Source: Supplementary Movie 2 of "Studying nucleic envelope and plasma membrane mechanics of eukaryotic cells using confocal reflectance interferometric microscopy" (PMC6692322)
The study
The authors build a label-free, non-contact reflection microscope that measures the phase of light returned from one thin layer of a living cell (depth resolution 1.5 µm), and use it to follow the height of membranes in cultured mouse embryonic stem cells (E14).

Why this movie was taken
It is one of three animations, each of a different interface: cell bottom, nuclear envelope ("nucleic envelope" in the paper) and plasma membrane. This one is the nuclear envelope, with focus about 4 µm above the cell bottom. It is a single 3D height plot computed from interferograms, not a direct image; there is no dye. X and Y run 0-15 µm, z is labelled 0-200 nm. Colour appears to follow height, but no colour bar is given. The paper says the envelope region is masked in such plots, so the flat blue surround is probably the masked-out area, not measured surface. Wide-field imaging runs at about 70 Hz; the movie's own frame interval is not stated.

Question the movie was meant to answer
Does the height of the nuclear envelope surface change over time, and if so, how and where within the measured region?

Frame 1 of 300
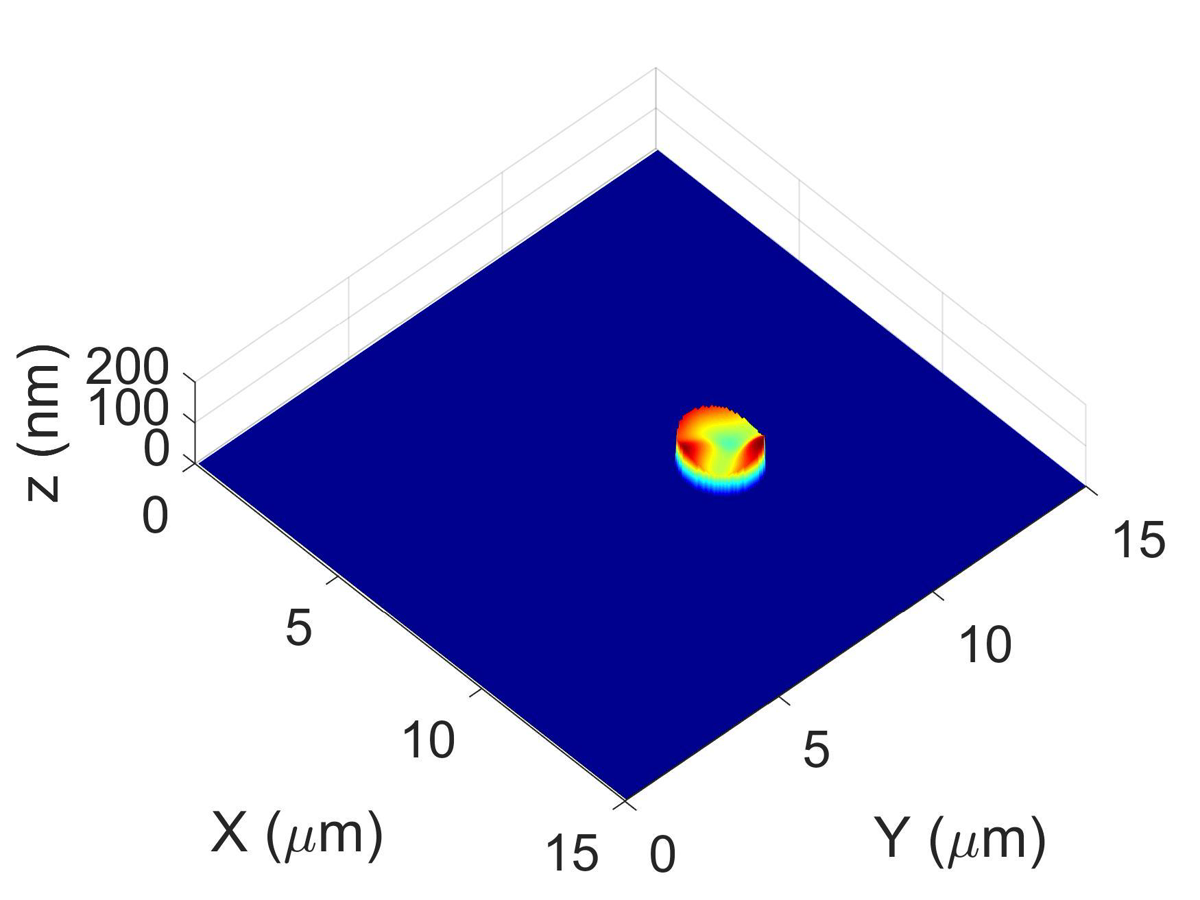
The nuclear envelope of a living mouse embryonic stem cell is the surface under study. Its inner and outer membranes are joined at nuclear pores, backed on the inside by the lamina and chromatin, and coupled outside to the cytoskeleton through LINC complexes. In other work, embryonic stem cells have little lamin A/C and soft nuclei, so this envelope is probably easy to bend. In living cells generally, thermal agitation makes such a surface fluctuate, and cytoskeletal forces and chromatin activity can add to that. Membrane tension, lamina stiffness and the surrounding viscosity set how far and how fast it moves. The experiment reads that motion without dye, from the phase of reflected light.

Only a patch roughly 2 µm across is measured here, a small part of the nucleus; its steep sides are the drop to the masked surround, not nuclear shape. Within it the envelope is uneven: two high areas lie near opposite edges, a moderately raised band runs along the far rim, and a shallow depression occupies the middle and opens toward the near rim. The relief is probably tens of nanometres, gentle for a patch this wide. The extremes at the rim could partly reflect less reliable phase there. One frame cannot separate standing curvature from a passing undulation; later frames can.

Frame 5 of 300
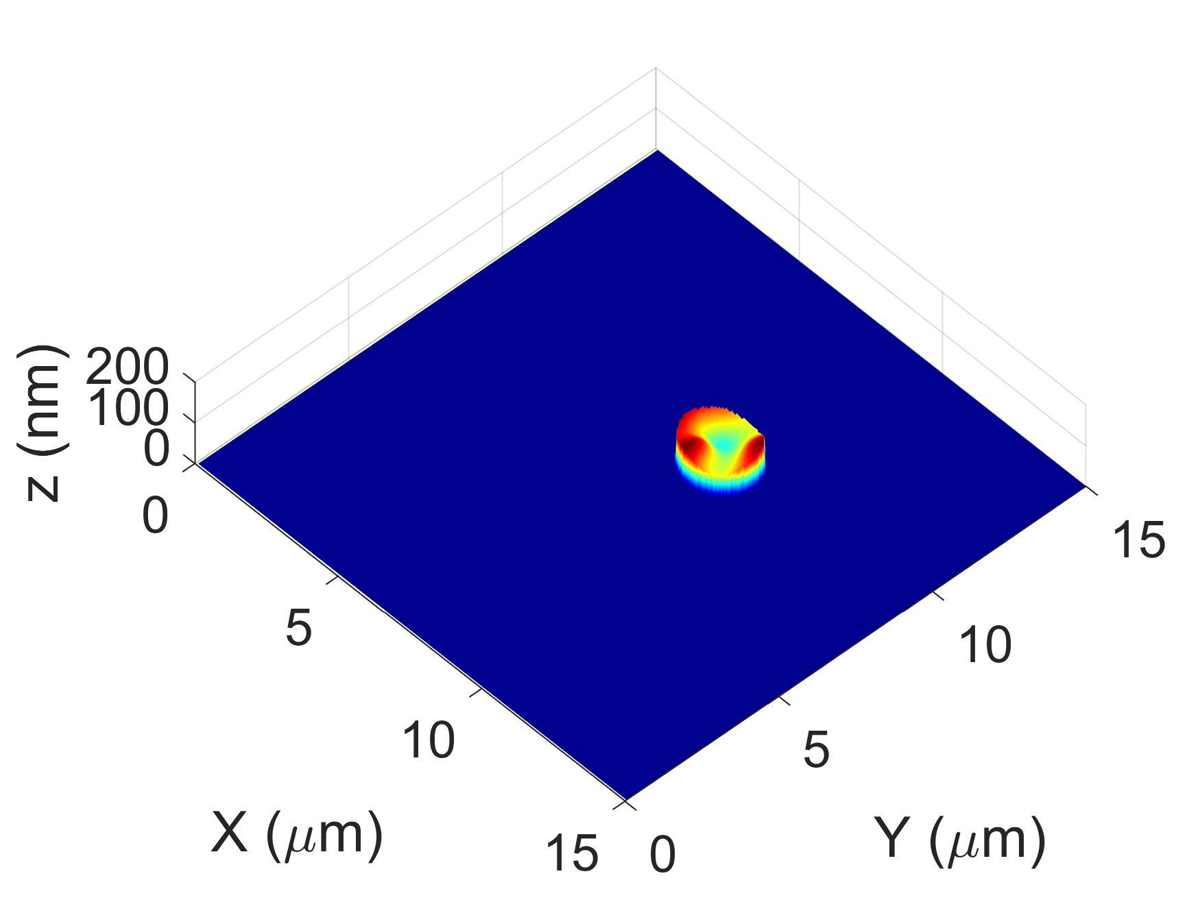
The nuclear envelope keeps its overall relief but bends more sharply. The central depression has become deeper and its lowest point has moved slightly toward one of the two high areas. That high area has risen and spread inward, steepening the slope between them, while the opposite one and the band along the far rim have changed little. Because one part sinks while its neighbour rises, this is not simply the whole nucleus or the focus shifting up or down; the envelope itself has probably changed curvature over about a micrometre.

The change is small, probably around ten nanometres. A soft envelope could bend this much through thermal agitation, with the lamina and membrane tension resisting and the fluid on both sides damping it. Cytoskeletal pulling or chromatin movement could do the same, and phase noise may contribute near the rim. The persisting pattern hints at some standing curvature with fluctuation on top, but two time points cannot show whether the deepening will reverse.

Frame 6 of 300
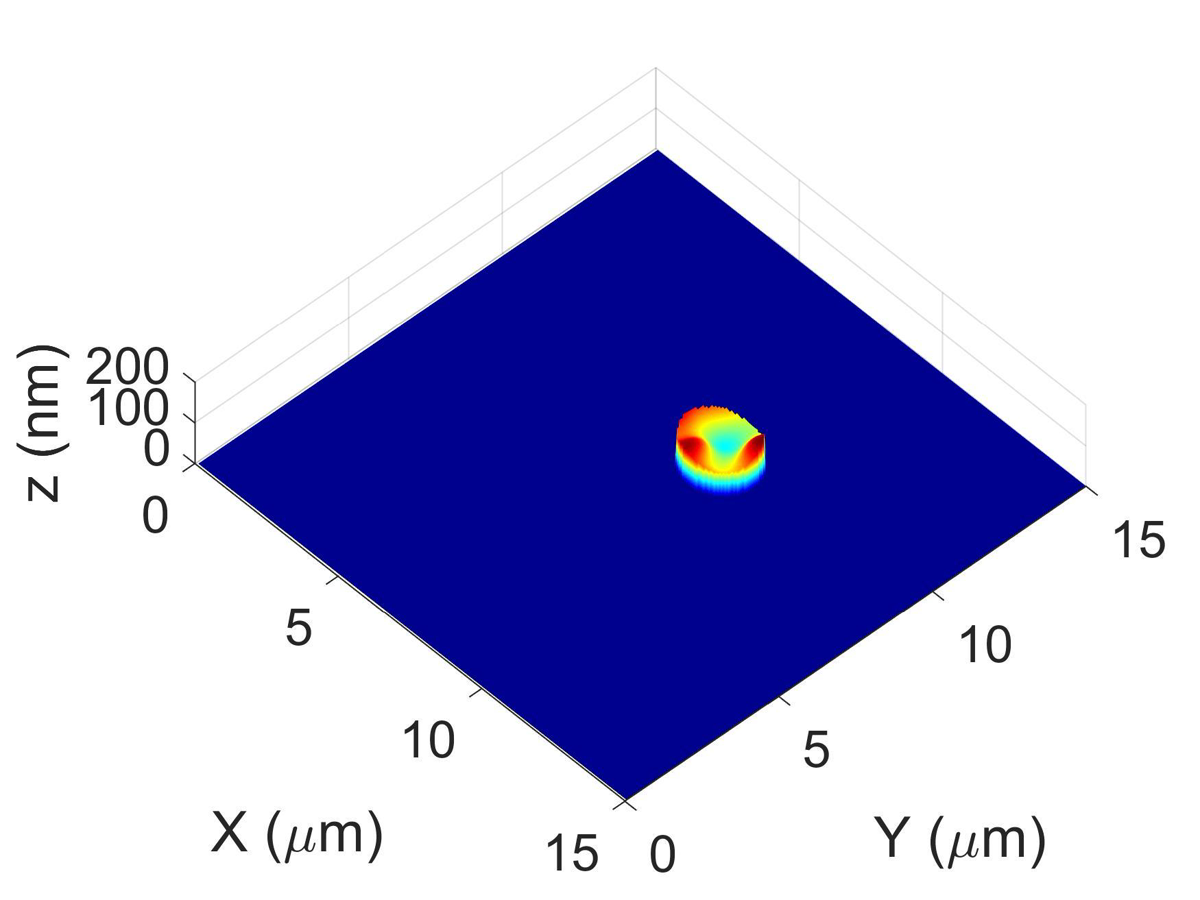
The nuclear envelope bends more sharply in one frame, this time because its raised parts lift around a centre that stays put. Both high areas and the near rim rise by about 3 to 5 nm, and the raised part of the far rim by some 2 to 3 nm, while the floor of the central depression stays at about the same height. Relief across the patch grows from about 39 to 44 nm. With the near rim raised, the depression, which used to open that way, is now more closed there. The hollow looks deeper and wider, and the far band lower, mainly because the colour scale follows the highest point.

A rise of the surroundings around a still centre could be local bending added to a small uniform lift of the nucleus, or a shift in the phase reference with the centre bending down against it; the movie cannot separate these. The two high areas keep their positions, which supports some standing curvature beneath the motion. The step is only a few nanometres, close to ordinary frame-to-frame fluctuation. It fits thermal agitation of a soft envelope, without excluding cytoskeletal or chromatin forces.

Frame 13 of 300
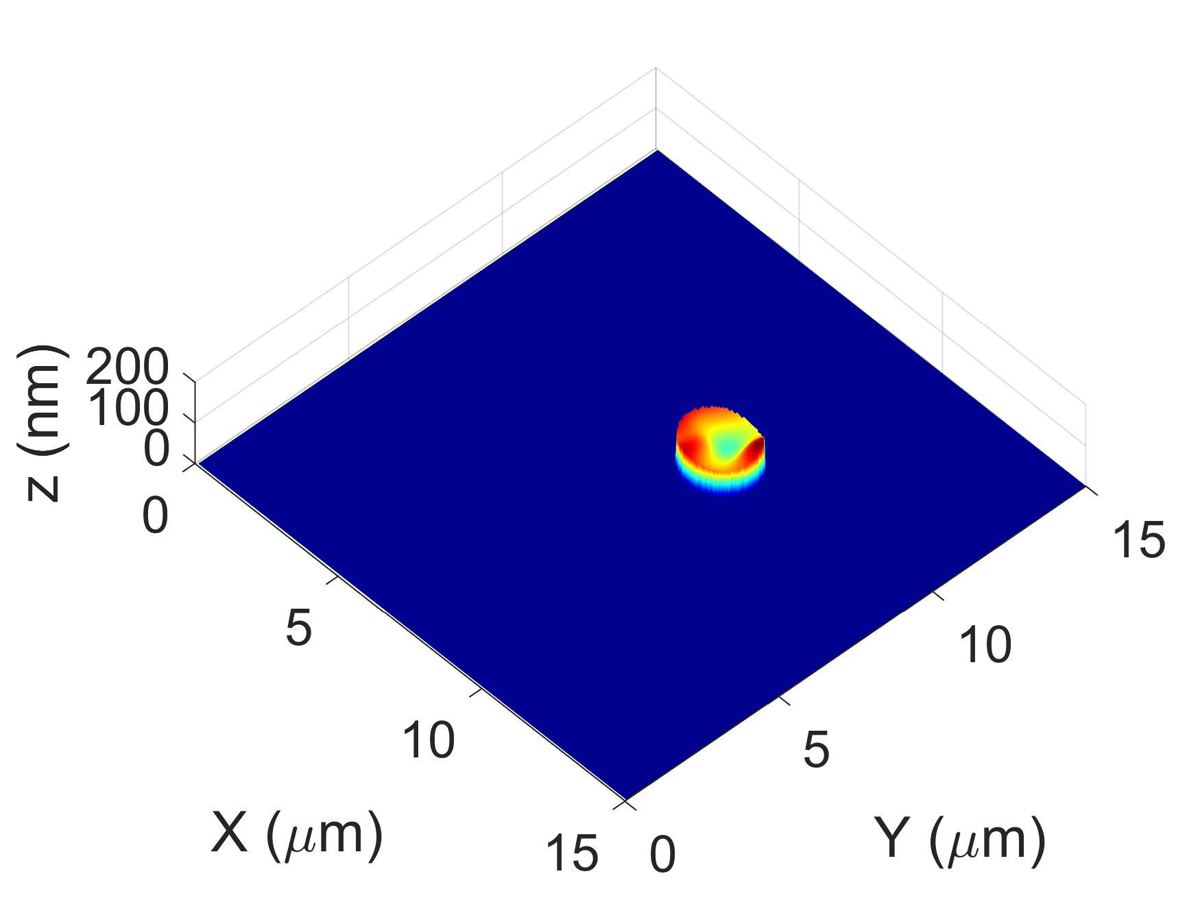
The nuclear envelope relaxes its sharp bend and flattens, mainly because its high areas come down. Both sink by about 6 to 8 nm, and one of them blends into the raised surface around it; the floor of the depression rises by only 2 to 3 nm, and the far and near rims end within about 1 nm of where they were. Relief falls from about 44 to 37 nm. The high area that blends in does not decline steadily: between the two time points it dips, regrows by almost 10 nm and falls again within a few frames.

Peaks falling while the centre rises slightly is a change of curvature, so a uniform drop of the nucleus or focus drift cannot explain it alone. A soft envelope would behave this way if thermal kicks displaced it and membrane tension and lamina elasticity pulled it back; a brief cytoskeletal or chromatin force that relaxed would look similar. The rapid swings at one high area are larger than those elsewhere, and because it lies at the rim of the patch they may include phase error. The surviving depression and high areas strengthen the case for standing curvature.

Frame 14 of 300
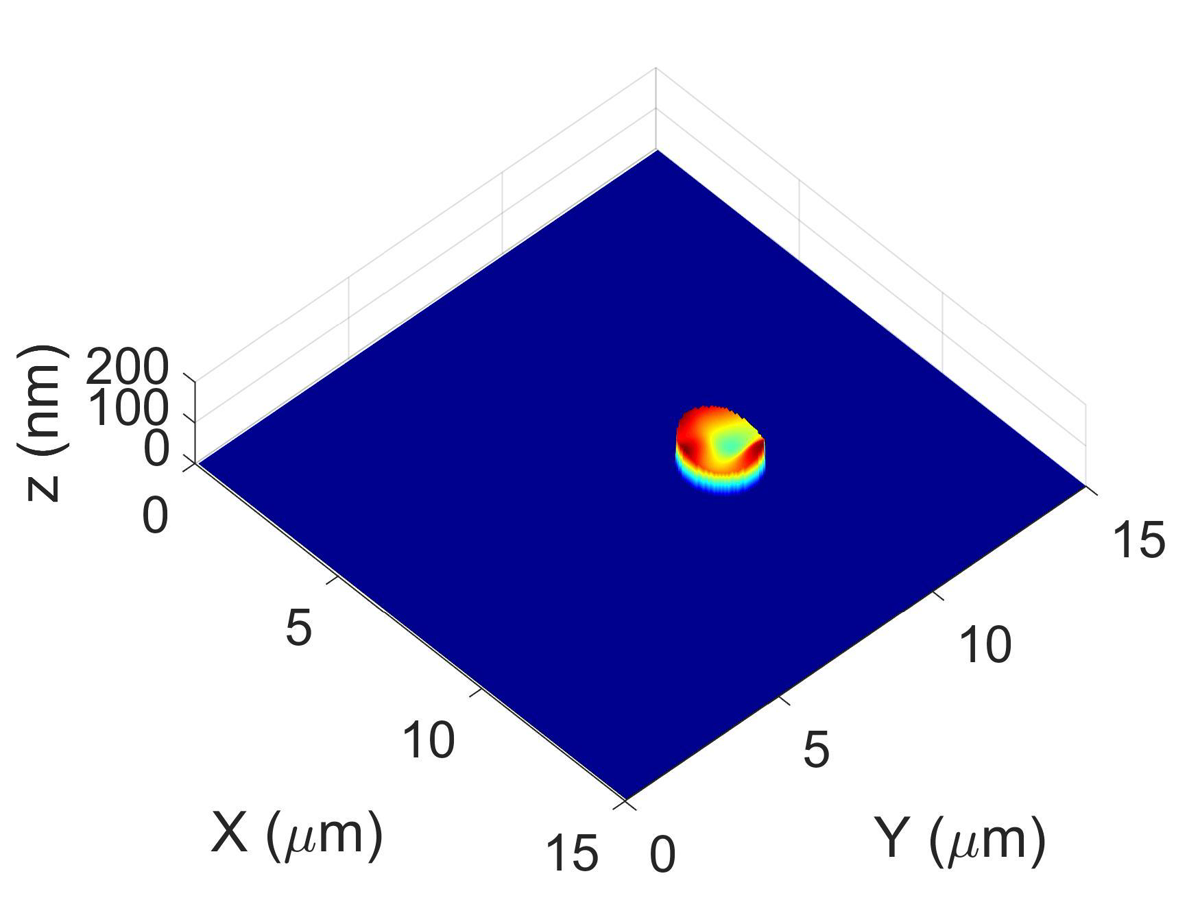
The nuclear envelope changes on one side only: the smaller high area, across the depression from the raised band, sinks by about 5 nm, while the larger one, the centre and both open rims move by about 1 nm or less. Relief eases from about 37 to 34 nm. The larger high area stands out again and looks regrown, but its height has hardly changed; it is now simply closer to the highest point of the patch, which sets the colour scale.

One side dropping while the rest holds still is not a rocking of the nucleus, in which the opposite side would rise. It is either a local sinking of the envelope or phase error at the rim, and the movie cannot tell which, because this high area touches the edge of the measured patch. A few nanometres in one frame is within the jitter seen at this spot before, so this is better read as continued fluctuation than as a separate event. It does not show whether thermal or active forces drive it.

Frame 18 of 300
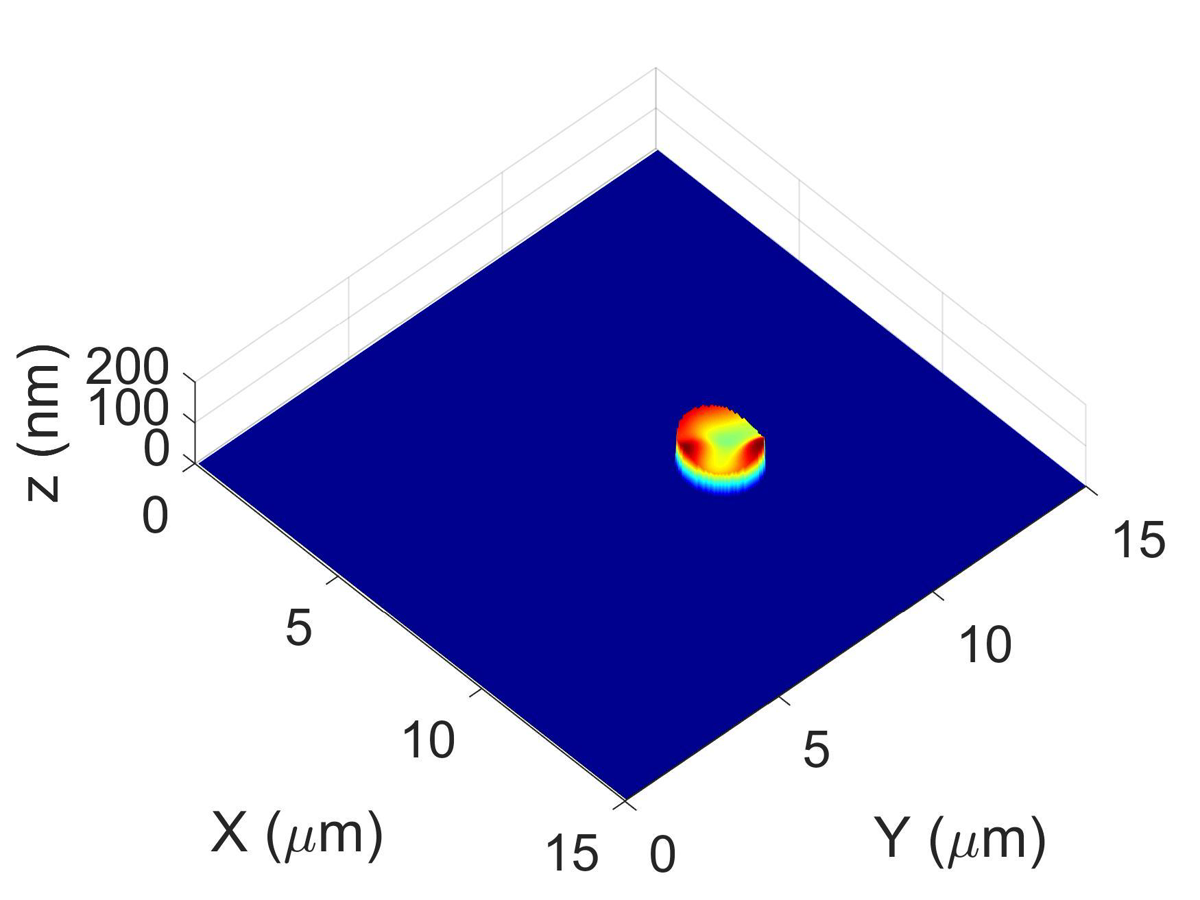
The nuclear envelope bends toward a saddle as the centre fills and both high areas rise. The floor of the depression comes up by about 4 to 5 nm and its lowest point shifts toward the far rim; the smaller high area regains the height it lost, about 7 nm, and the larger one ends about 3 nm higher after a brief excursion upward. The near rim between them ends about where it was, so it now stands lower relative to the peaks, and the depression reaches toward it in a shallow trough. The raised band on the far side stays high along the edge.

The centre and both sides rising together is partly what a small lift of the nucleus or a shift in the phase reference would give, but the still near rim shows that the envelope also changed curvature on about the scale of the patch. Return toward an earlier shape fits a soft envelope fluctuating about a standing saddle-like relief, held by tension and lamina elasticity. Thermal and active driving remain indistinguishable here, and the peaks' growth at the rim may include phase error.

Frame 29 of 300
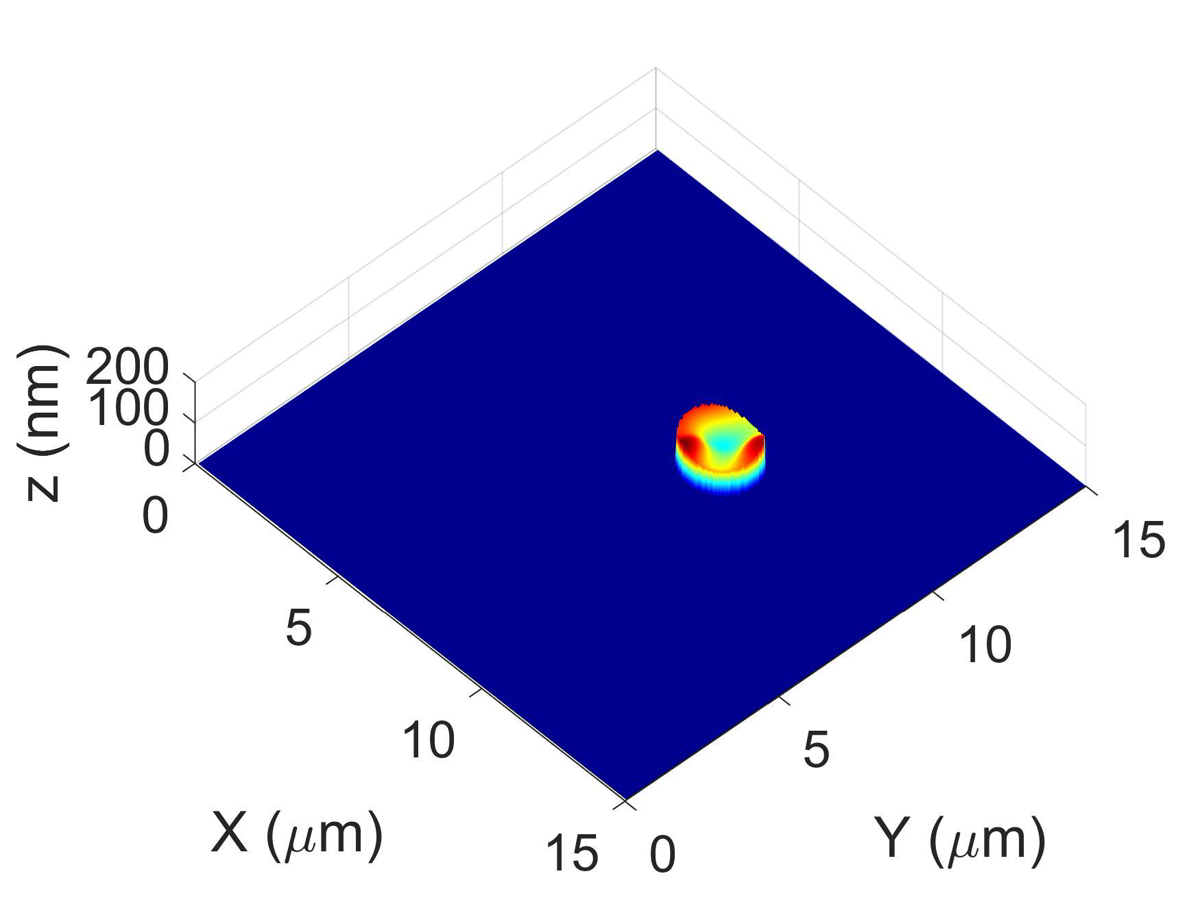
The nuclear envelope dips again in the middle, a second deepening after the first one reversed. The hollow first goes on filling for a few frames, then deepens over about five and stays deep. Its floor ends about 6 to 7 nm lower and its lowest point moves back toward the centre. The high areas also grow, one by about 7 nm and the other by about 3, so relief rises from about 32 to 45 nm. The near and far rims rise only by 1 to 2 nm, so the slopes steepen and the saddle becomes more of a bowl, partly closed at the near rim.

The centre falls while the peaks rise, which argues for local bending over about a micrometre rather than lifting of the nucleus or focus drift. The far band looks lower only because the colour scale follows the growing peak.

A depression that deepens, recovers and deepens in the same place suggests a more compliant spot or standing curvature there. Because it stays deep for several frames, independent noise in each frame cannot account for it. Thermal agitation could suffice, though slow cytoskeletal or chromatin forces remain possible.

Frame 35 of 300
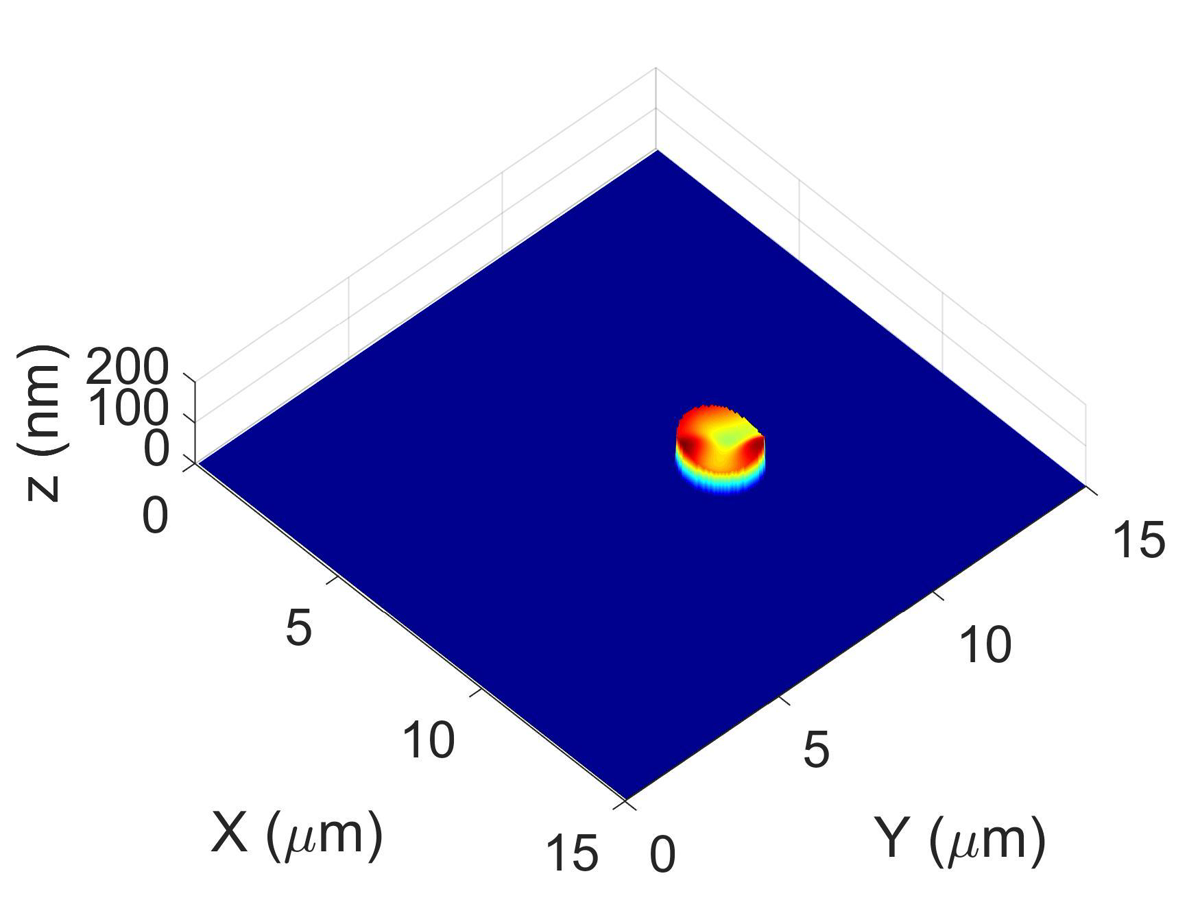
The nuclear envelope recovers quickly from its second dip. Relief peaks at about 48 nm just after the last note; then, within about five frames, the floor of the depression rises by some 10 nm to leave a shallow remnant, with its lowest ground shifted toward the far rim beside one of the high areas. The larger high area sinks by about 4 nm and the opposite one by about 1, while the near rim rises slightly and forms a low bridge that closes the depression on that side. Relief is down to about 30 nm.

The centre rises while the peaks fall, so this is a loss of curvature, not a lift of the whole nucleus, even though the patch's mean height goes up by 2 to 3 nm as the hollow fills.

Two cycles of sinking and recovery around the same peaks favour reversible bending about a standing shape, with tension and lamina elasticity probably restoring it. The shallow state again has its low ground toward the far rim, as at frame 18, perhaps part of that standing shape. Thermal and active forces remain unseparated.

